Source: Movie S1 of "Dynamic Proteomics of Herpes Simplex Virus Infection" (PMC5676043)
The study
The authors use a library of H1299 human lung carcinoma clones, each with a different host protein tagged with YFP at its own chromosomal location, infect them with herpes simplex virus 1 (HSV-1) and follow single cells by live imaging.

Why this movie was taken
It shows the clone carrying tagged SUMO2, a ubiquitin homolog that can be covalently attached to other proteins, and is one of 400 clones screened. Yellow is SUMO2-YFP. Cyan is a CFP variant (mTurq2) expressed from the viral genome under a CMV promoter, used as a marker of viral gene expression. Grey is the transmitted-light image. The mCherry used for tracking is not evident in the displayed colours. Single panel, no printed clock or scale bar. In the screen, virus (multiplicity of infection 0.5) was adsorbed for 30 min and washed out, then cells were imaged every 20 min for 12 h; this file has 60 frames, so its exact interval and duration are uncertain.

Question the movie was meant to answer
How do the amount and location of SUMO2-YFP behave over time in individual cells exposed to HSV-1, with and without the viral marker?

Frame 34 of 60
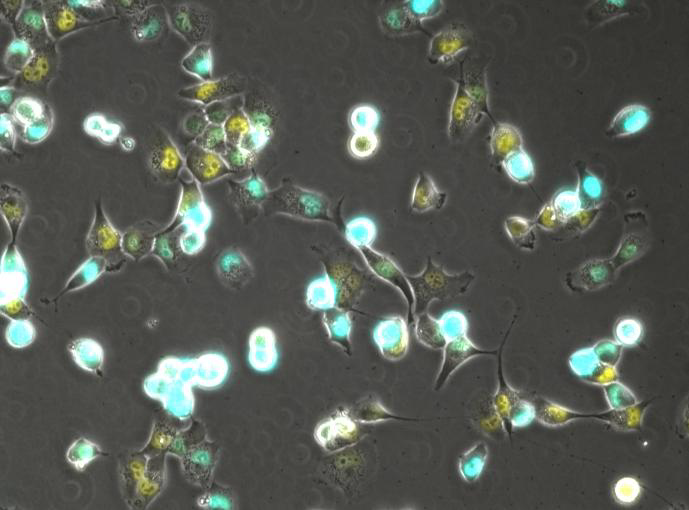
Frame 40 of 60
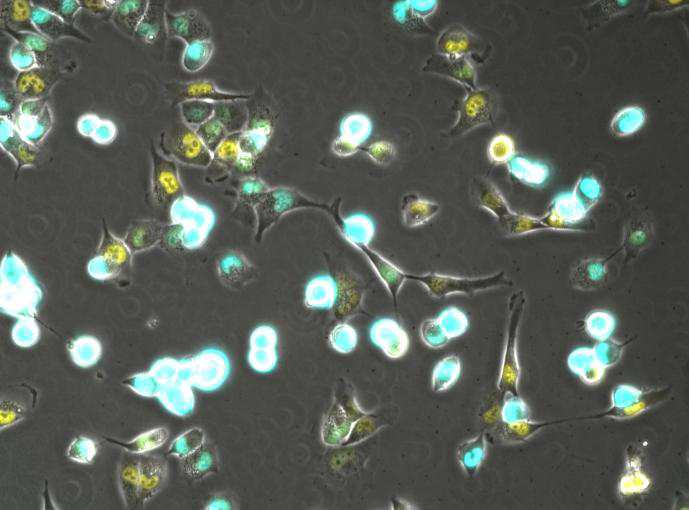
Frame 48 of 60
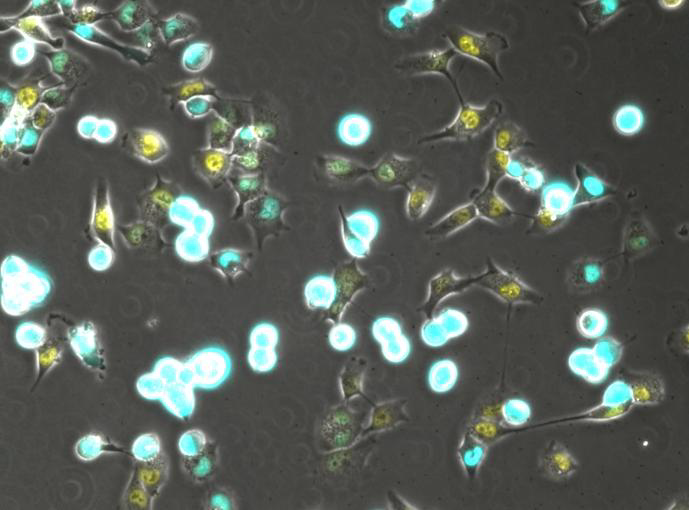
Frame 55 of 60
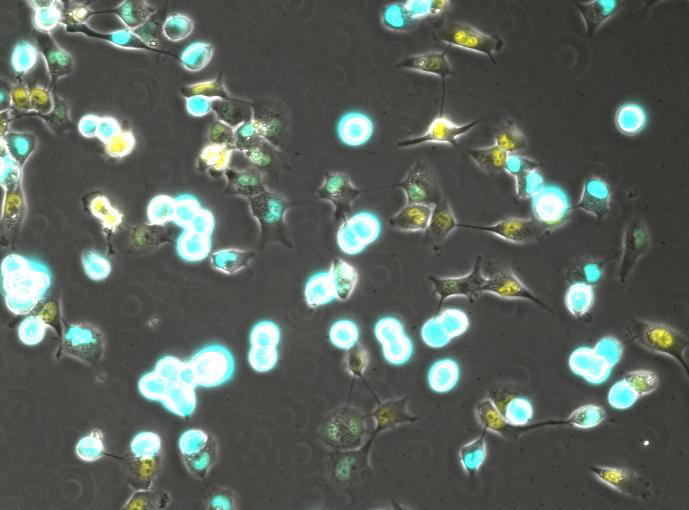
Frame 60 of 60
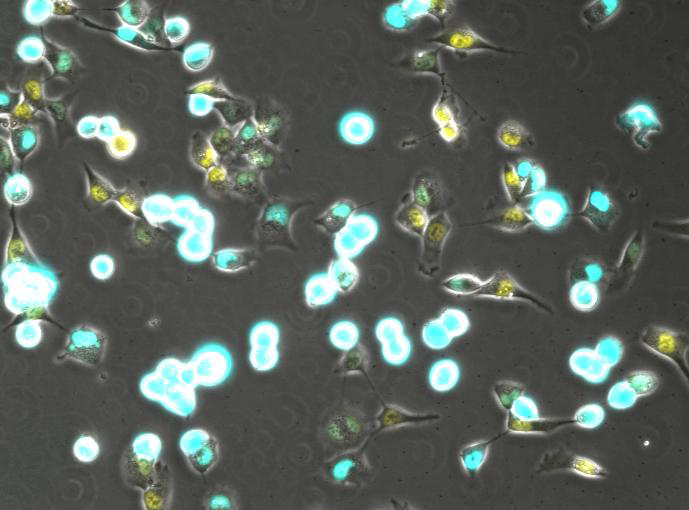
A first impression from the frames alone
A strongly marked, SUMO2-depleted cell appears to split in two and partly respread, at the same time as its unmarked neighbour divides. Seen: this cell is one round, saturated body at frames 36-39. It elongates at frames 40-41 and becomes lobed by frame 44. From about frame 46 it shows two separate, unequal marker bodies: a small compact one, and a larger one that regains visible spread cytoplasm by frames 55-60. The touching SUMO2-rich cell rounds and splits in almost the same frames (39-41). The notes describe division only in cells with weak or no marker. Inference: a cell deep in viral expression may still have attempted mitosis on schedule, perhaps as a sister or cell-cycle-matched partner of its neighbour. Alternatively its nucleus or cell fragmented, or a neighbouring marked cell slid in. The unequal sizes favour fragmentation or abnormal division over normal cytokinesis.

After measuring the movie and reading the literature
Infected cells stall, then divide, some abnormally
One brightly marked herpes-infected cell really does split, after about five rounded frames where nine unmarked cells in the same film took one or two; three of four other marked cells stayed round longer still and ended abnormally, but no DNA was imaged, the cells were hand-picked, and both division after infection and this kind of stalling were already known.

Three tests the stronger claim needs cannot be run on this file: a DNA or mCherry channel, an ICP0-null or uninfected movie, and blind scoring of every division. What follows is therefore one confirmed event and an exploratory pattern.

The event is real. A strongly marked, SUMO2-poor cell is flat with a bounded cyan nucleus to frame 33, a sphere at 35-39, bilobed at 40-41, and shows two compact marker bodies from about 46, with cytoplasm respreading. It is isolated before it elongates, so no other cell slid in. The bodies differ mildly in area (208 against 255 pixels at frame 53, order reversed at 49). Division fits better than fragmentation, but chromosome segregation is not seen. The yellow neighbour splits one frame later; the two are apart from frame 1 and neither divides before 34, so sisterhood is untestable.

The pattern is time. In nine of nine complete unmarked divisions the cell is fully round for one or two frames. In five of five marked cells it is longer: 3 for a very weakly marked cell, 5 for the target, and 8, 8 and about 11-12 for three others, of which one splits raggedly, one becomes a flat binucleate cell and one keeps a single multilobed nucleus. An outline-based score agrees where cells do not touch (3, 6, 10, 11 against 1-2), but cannot measure the target.

Evidence against: four unmarked cells are not short, and a very faintly marked cell took about three frames. With these at their lower bounds p = 0.003, but p = 0.10 if the four in truth lasted longest. In the RPAP3 movie two of three marked cells stall and one does not; in the YTHDC1 movie one weakly marked cell divides normally; the SLTM movie is unreadable for this. Re-fusion of daughters cannot be excluded for the binucleate cell.

The source paper already reports that 14% of infected cells divide after CFP begins and that CFP then usually stops rising. Figs 1, 3, 5, 6 and S3 show no mitotic duration or abnormal exit of marked cells. PMC3447814 states that cells expressing ICP0 before mitosis stall early and then divide prematurely without segregation. The 1999 paper it cites could not be opened.

Verdict: a real, delayed and possibly imperfect mitosis in one cell. The kind of event is in the source and its likely mechanism is in older work. Only the per-cell range of delays and fates is left as possibly new, and it rests on few cells.

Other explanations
1. Cytopathic cell or nuclear fragmentation without mitosis: about 0.1 for the target. For: rounding while strongly marked. Against: two bodies of similar area and reflattening. For cell E, with a multilobed nucleus and no lasting split, this rival is stronger, about 0.35.
2. Second marked cell sliding in: about 0.02. Against: others stay visible.
3. Cell fusion giving two nuclei: about 0.03 for the target. For cell B (furrow 33-35, flat and binucleate from 41) furrow regression and re-fusion of daughters cannot be separated; large multinucleate-looking bodies occur in the SLTM movie.
4. Sisterhood explains synchrony: untestable, about 0.2 (inference); separate and undivided frames 1-33.
5. Long rounding due to selection, phototoxicity or clone and not infection: about 0.4 for the group pattern. For: hand-picked cells, four unmarked cells not short, worst-case p = 0.10. Against: 9 of 9 complete unmarked divisions, early and late, took 1-2 round frames.
6. Visible marker itself selects cells that stay round longer, since marker accumulates with time: not separable here. Against it for B, D and E only: marker is visible before rounding.

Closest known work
PMC3447814 (opened, passages on mitosis terms). Same: states that cells expressing ICP0 before mitosis stall in early mitosis and eventually undergo premature division without chromosome segregation, giving aneuploidy. Differs: it studies centromere proteins; the passages read give no per-cell duration or outcome by marker level in H1299. Left as new: only the per-cell spread of round-phase lengths and fates, in five cells.
PMC5676043 (source, opened in parts): same cells and virus; counts marked divisions and later CFP slope; no delay or outcome found.
PMC112980 (Lomonte & Everett 1999, 'Vmw110 inhibits progression of cells through mitosis and from G1 into S phase'): could not be opened; known only by citation, probably the primary description.
PMC13645362 (HSV-2 S-phase arrest): search opening only; different stage and virus.

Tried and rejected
Marker dose through division: not measurable, clipped composite and bright haloes. Area frames where bodies merged with neighbouring signal (47, 54-56, 58-60) discarded. First permutation left out weakly marked C; replaced by tests that include it and the counter-cases. Objective rounding score fails for touching cells, including the target. Ancestry: no common mother to frame 1. SLTM movie searched in two crops without a followable marked division. Two 1999 papers not opened (the second id was a guess) and not returned by search. No conversion to minutes: 60 frames do not fit the stated 20 min for 12 h.

